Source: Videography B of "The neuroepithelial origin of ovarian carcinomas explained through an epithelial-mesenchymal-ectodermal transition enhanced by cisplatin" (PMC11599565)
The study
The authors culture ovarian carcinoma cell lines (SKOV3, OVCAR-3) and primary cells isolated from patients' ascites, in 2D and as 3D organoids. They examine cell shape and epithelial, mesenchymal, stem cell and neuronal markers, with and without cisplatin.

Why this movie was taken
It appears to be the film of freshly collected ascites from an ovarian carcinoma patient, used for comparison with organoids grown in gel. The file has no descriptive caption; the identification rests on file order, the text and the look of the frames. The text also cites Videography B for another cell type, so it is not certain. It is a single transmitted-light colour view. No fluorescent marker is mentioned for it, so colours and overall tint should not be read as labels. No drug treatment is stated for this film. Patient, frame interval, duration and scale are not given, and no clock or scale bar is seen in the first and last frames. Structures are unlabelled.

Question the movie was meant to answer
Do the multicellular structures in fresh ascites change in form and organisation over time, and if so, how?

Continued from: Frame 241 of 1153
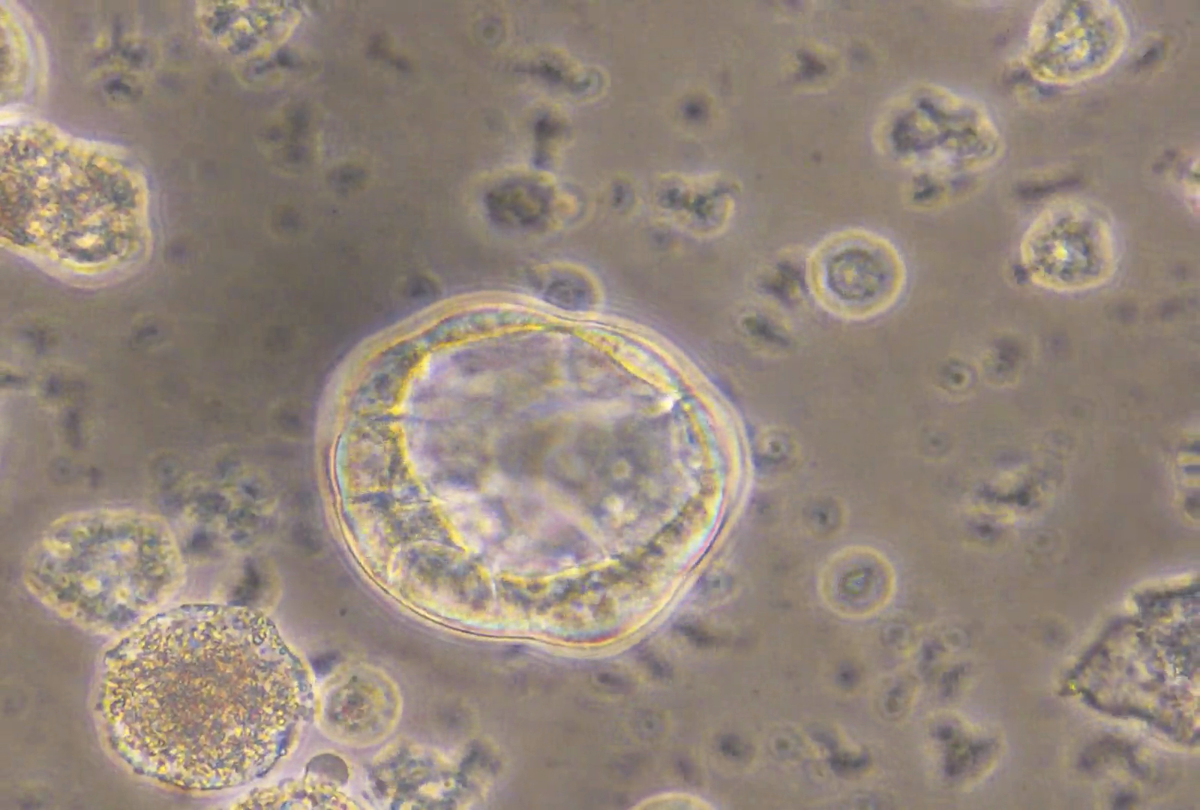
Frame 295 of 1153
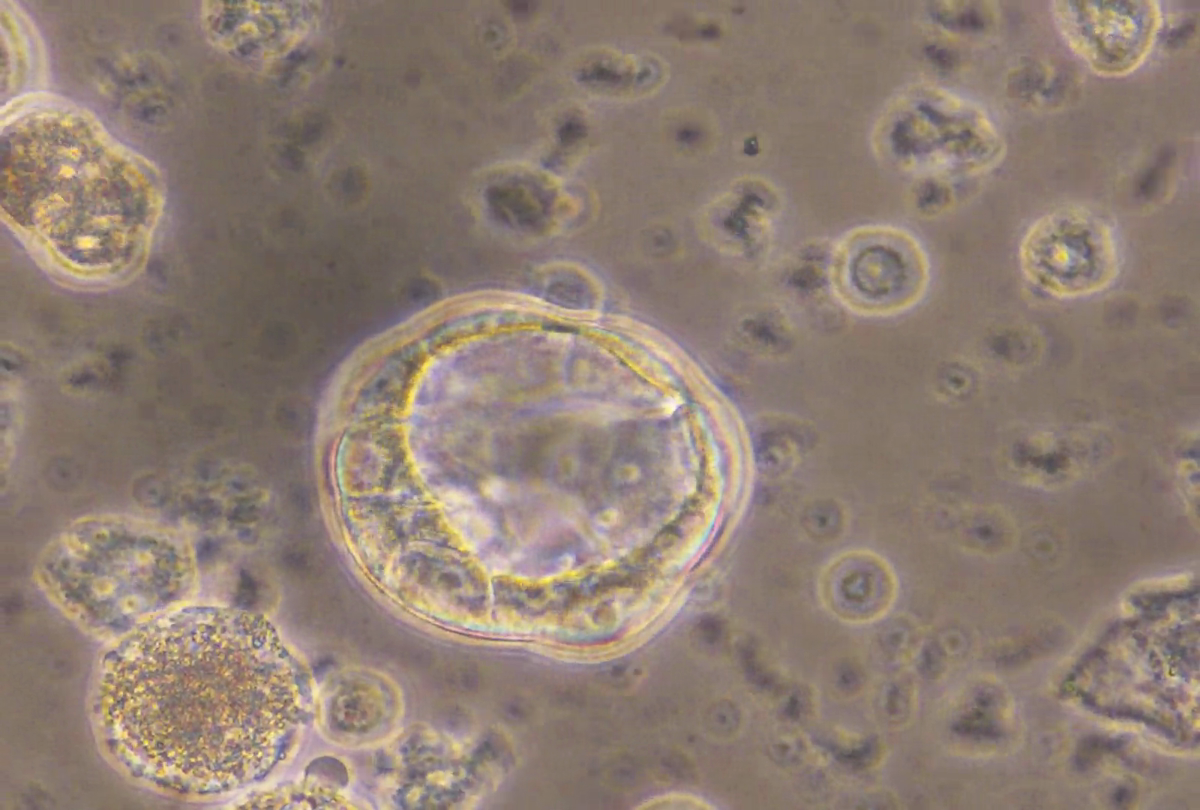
The cyst holds its form while the free cells around it keep drifting and turning, so passive transport still dominates. A small irregular cluster beyond the cyst moves further from it and swings from a broad to a more upright profile, and the round, haloed cell nearby slides slowly in the same direction. Larger neighbours there barely move, probably because they are heavier, settled or lying at another depth. The round cell extends no protrusion, which argues against crawling. Its inner ring and bright centre sharpen, perhaps a nucleus or vacuole coming into focus.

A second ringed body, with a clear oval border, sharpens in the arched unit low in the cyst's wall as the focus shifts again, while the one in the side wall stays a blurred outline. Two neighbouring units each holding one such body makes nuclei more plausible, though vacuoles would look similar. The cavity shows no expansion or collapse, and the small cell on the rim remains unspread.

The vacuolated cluster tilts further over the compact spheroid and now looks more tapered. Rolling explains this better than active reshaping, and the two show no fusion.

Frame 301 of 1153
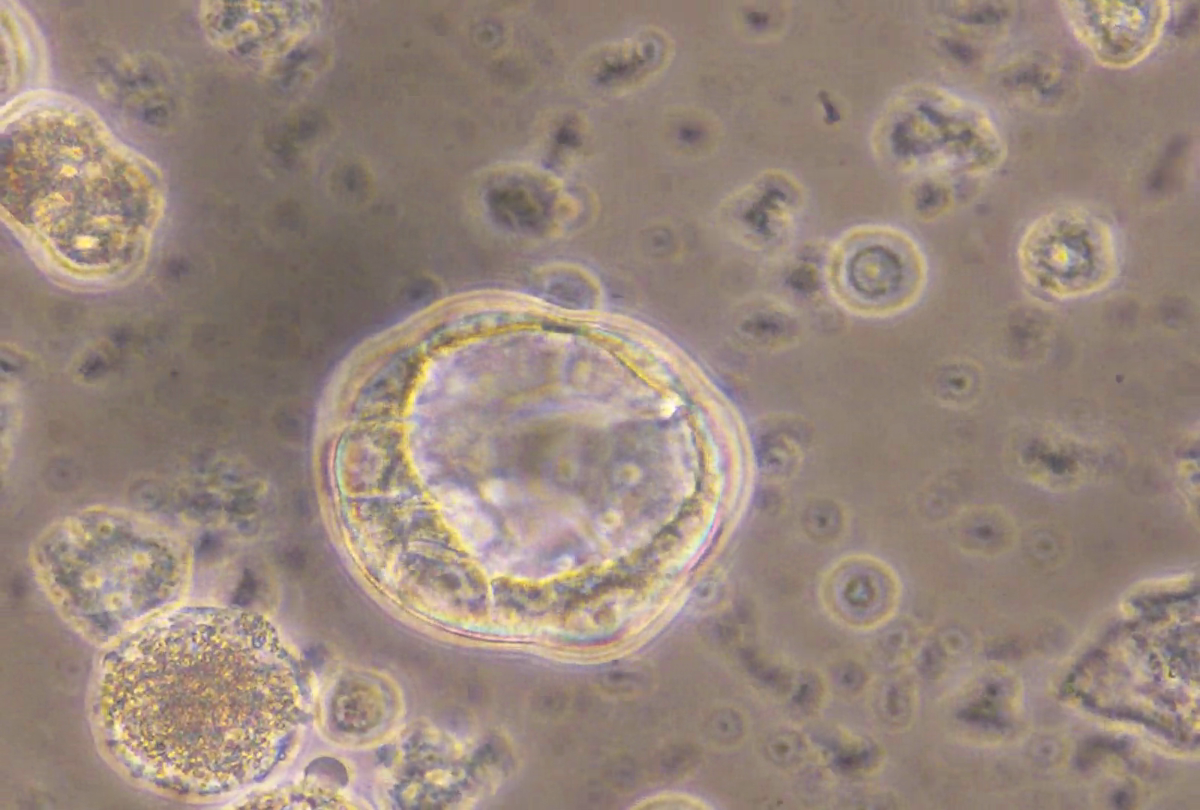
The small bodies in the fluid shift and turn together while the cyst, compact spheroid and other large structures hold their places, so passive transport still sorts the population by size, depth or attachment. Almost all of this motion falls in a single step after several nearly still frames. That reflects how the film was sampled, with each image held for six frames, and not a burst of cell activity.

The vacuolated cluster tips slightly away from the cyst, and its tapered outline becomes rounder, but its lower end stays against the spheroid. Its clear spaces keep their relative arrangement, so it probably pivots about that contact. Adhesion there could act as a hinge, though simple resting would look the same, and some change of shape is possible. The reversal of the taper fits turning better than compaction.

The cyst's wall units, ringed bodies and rim cell show no visible change.

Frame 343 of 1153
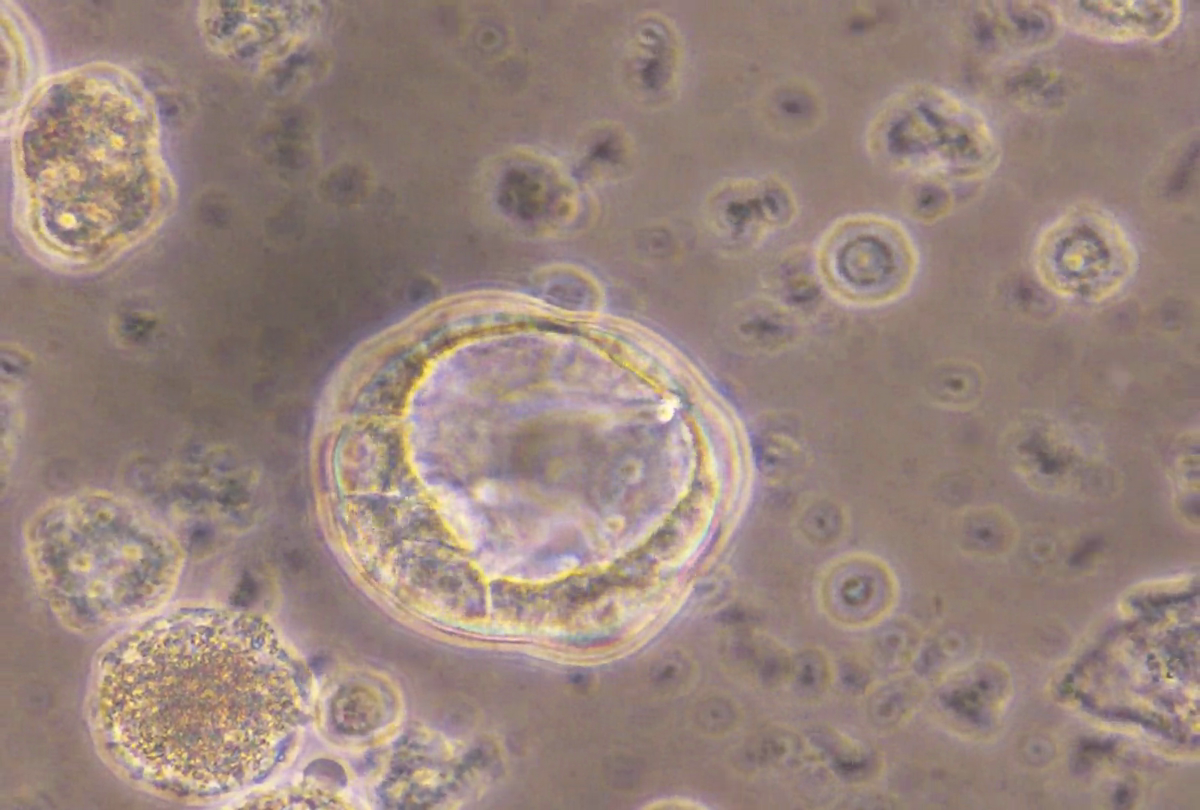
The large granular cluster beyond the cyst swings toward upright almost as one body, so passive rotation still explains its changed shape better than active remodelling. Its bright inclusion stays at the lower end and its other bright granules roughly keep their order, while its waisted, two-lobed outline becomes easier to see. That waist could mark two joined cell masses, but it is not evidence of division or fusion. Smaller bodies turn too: above the cyst, a small dark companion swings from above its larger neighbour to beside it.

The vacuolated cluster becomes rounder and drifts slightly away from the cyst. Its contact with the compact spheroid looks shorter and may be lost, which weakens my earlier adhesive-hinge idea and makes simple resting more likely.

The cyst keeps its cavity, wall partitions and unspread rim cell. The ringed body fades as rounded inclusions across the cavity sharpen, probably through refocusing, so their clarity does not show secretion or cell shedding.

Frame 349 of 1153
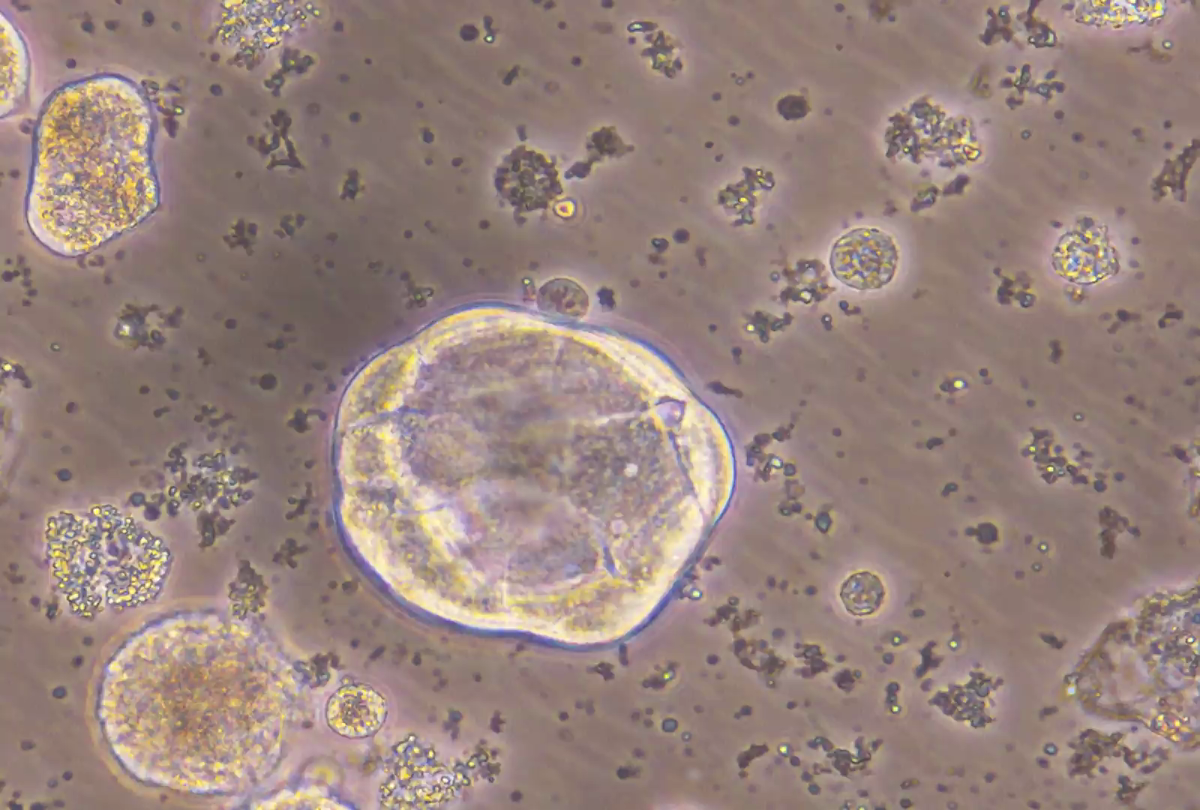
The cyst has not remodelled. The focus has moved to another depth, where its wall proves to extend across the face of the cavity. Granular cytoplasm-like patches now cover much of the formerly pale centre, and fine borders cross them and meet at corners, as in a sheet of joined cells. This supports a closed epithelium-like shell, though its cell type is still unknown. The bright inclusion now reads as a small triangular clear space where borders meet, perhaps a gap or vacuole. The envelope resolves to one thin edge, so its layered rim was mostly halo, and its smaller outline is not shrinkage.

The free bodies keep their positions but sharpen together into granular cells and clumps of tiny particles, many probably debris settled at one level. The "vacuolated cluster" is a loose mass of refractile granules, perhaps a degenerating cell or aggregate. Clear gaps separate it and the granular sphere from the compact spheroid, so I overcalled those contacts. The rim cell remains round, with dark inclusions.

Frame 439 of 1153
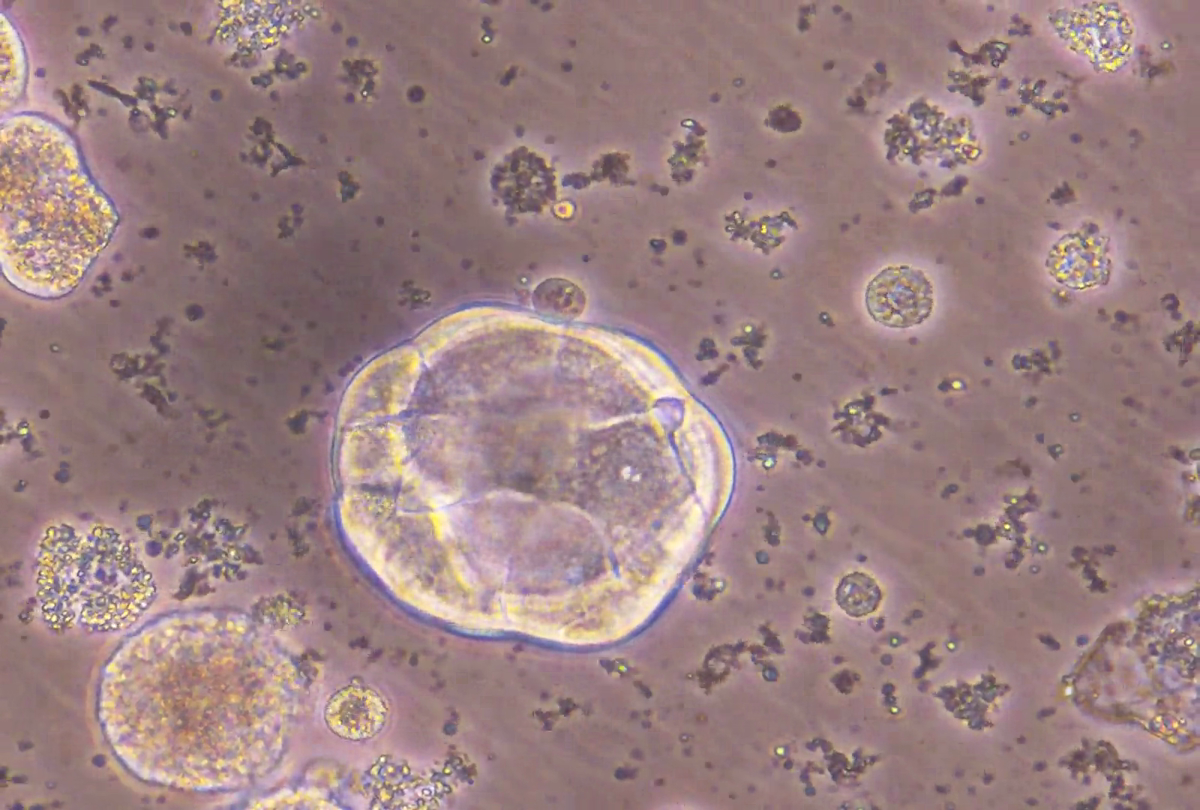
The cyst keeps its size, while a broad compartment low on its face becomes clearly bounded. Its arched upper border emerges gradually, then persists and meets lines running into the wall. It is probably the junction around a large, flattened cell or pair of cells, since a short partition already rises from its base. The outer edge stays similarly sharp, so slight bulging is possible, but a small depth change could expose the same border; division is not shown. This return weakens my earlier idea of a passing fold. The triangular clear space also becomes fuller and rounder, perhaps as fluid opens a gap or vacuole, or just through a change of view.

The rim cell stays in place while the dark particle beside it moves away, which modestly favours attachment over resting. The smooth-edged granular aggregate drifts away from the cyst and then slows, its pointed corner turning outward, so it probably rotates as a coherent mass. A round granular cell slides past the cyst, coming no closer to it, and puts out no protrusions, while debris clumps shift and loosen, so passive transport continues.

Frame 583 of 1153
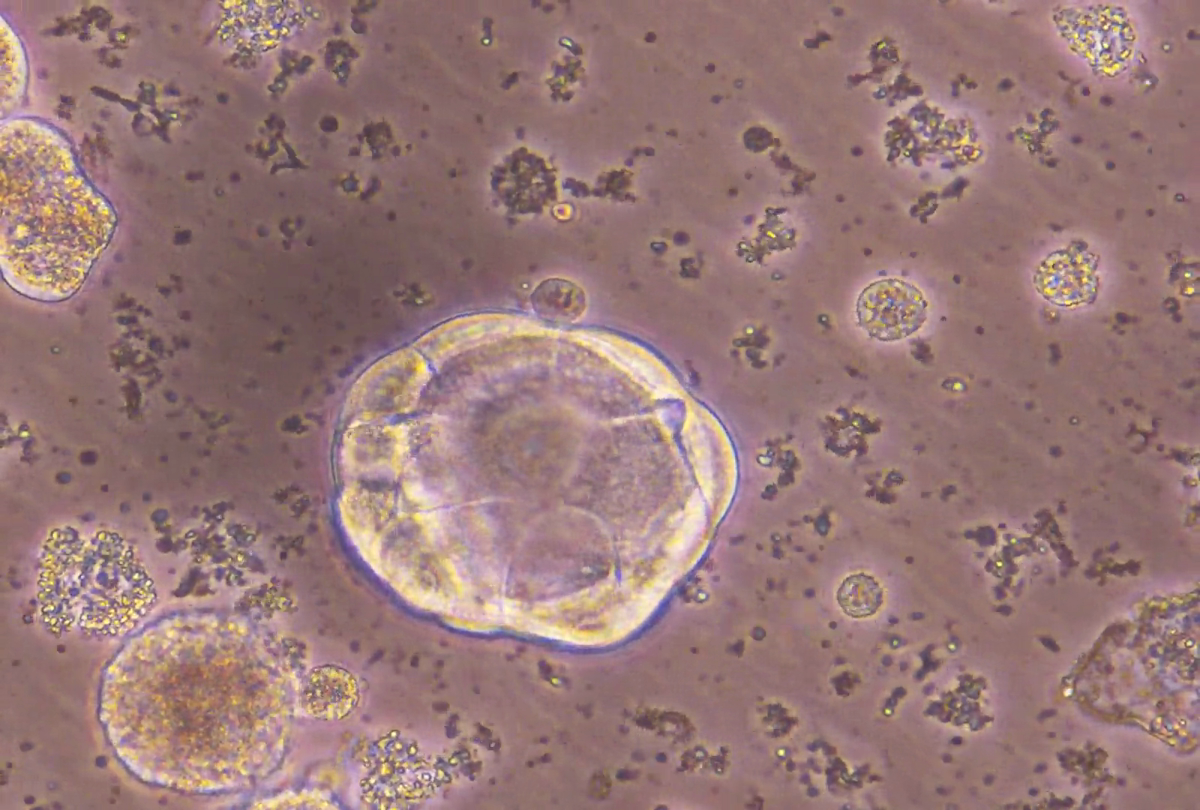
The cyst's surface sheet now shows its cell borders more completely while the shell stays closed. The broad, flattened compartment low on its face resolves into two neighbouring units. Its wide arch separates into a nearly straight border and a smaller, rounder arch on the side near the triangular space, and the free side of that arch curves down to the short partition already seen at the base. The two feet of the smaller unit stay the same distance apart, so this is not a cell being pinched narrower by its junctions. A lateral border emerging into view, through slight bulging or a depth change, explains it better. Because its foot was there before, it is not evidence of division.

The triangular space stays full for most of the interval, then slims with concave sides, so the rounding I described earlier was not sustained filling. The bright inclusions in the neighbouring unit merge into one spot and then vanish, perhaps as vesicles move or leave focus. A round granular zone emerges centrally and persists, probably deeper wall or lumen contents.

The small granular sphere holds back, then drifts between frames 535 and 547 to the compact spheroid's edge without denting it. The rim cell stays put.

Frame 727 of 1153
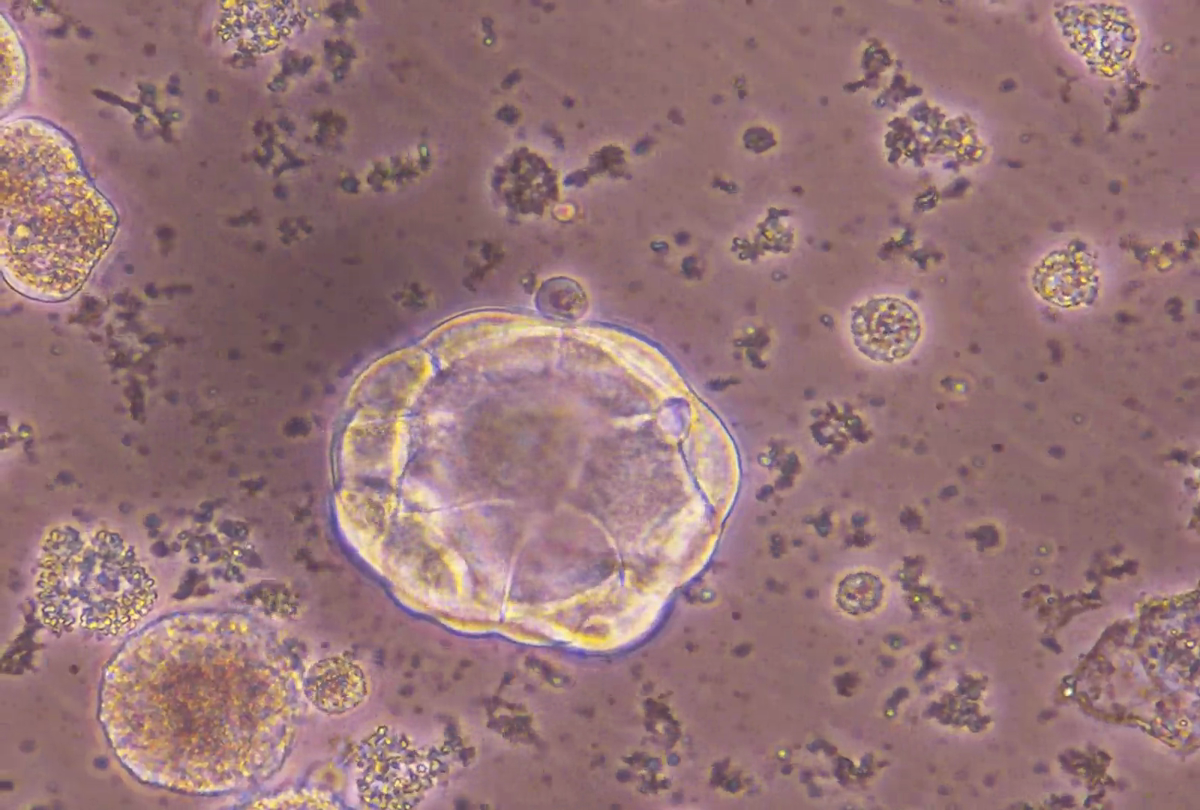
The cyst's surface sheet keeps adjusting while the shell stays closed. The space at the junction near its side first keeps its concave triangular shape, then fills out stepwise into a rounded, pale vacuole-like pocket. Fluid may be gathering there, between cells or inside a vacuole. The adjoining borders persist, so the sheet has not torn, but a slow depth change could contribute.

In the low unit, the border rising from the base sharpens, straightens and leans toward the apex, while the top of the arch fades. The unit's feet stay about as far apart as before, so it has not clearly widened or narrowed. Tension pulling a bowed border straight could do this, as could that border coming into focus. No new partition shows division.

The lower envelope becomes more lobed, as if wall cells bulge slightly, without clear overall swelling. The rim cell remains round and in place, now with a compact dark inclusion, while the debris clumps keep shifting and rearranging.

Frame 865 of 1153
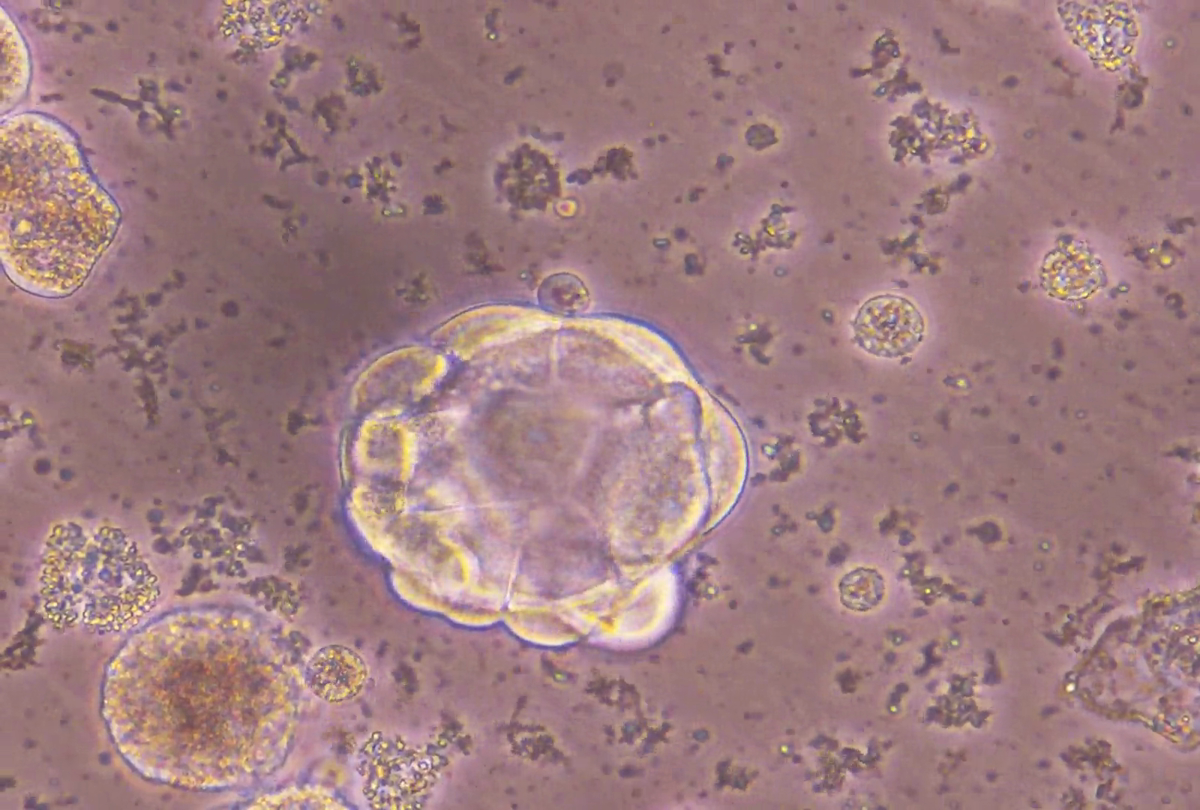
The cyst's wall is now actively remodelling: its cells round up and bulge while the shell as a whole keeps nearly the same size. The change starts slowly and speeds up late. A pale, almost granule-free dome swells from the lower wall beside the low unit, and a cleft deepens between it and the neighbouring side wall. Meanwhile the granular unit on that side gathers into a rounded mass with a sharp edge, and the opposite wall cells also become more domed. Nearby debris stays about as sharp, so refocusing alone cannot explain this.

Rising cortical contractility or loosening junctions would round cells this way. The dome is probably a large bleb or a swelling cell filled with displaced fluid; stress or early extrusion is possible, but nothing detaches.

The vacuole-like pocket loses its closed round outline and blends into the top of the granular mass, so its filling was temporary; whether it drained or merged is unclear. The low arch fades too. The rim cell stays put.

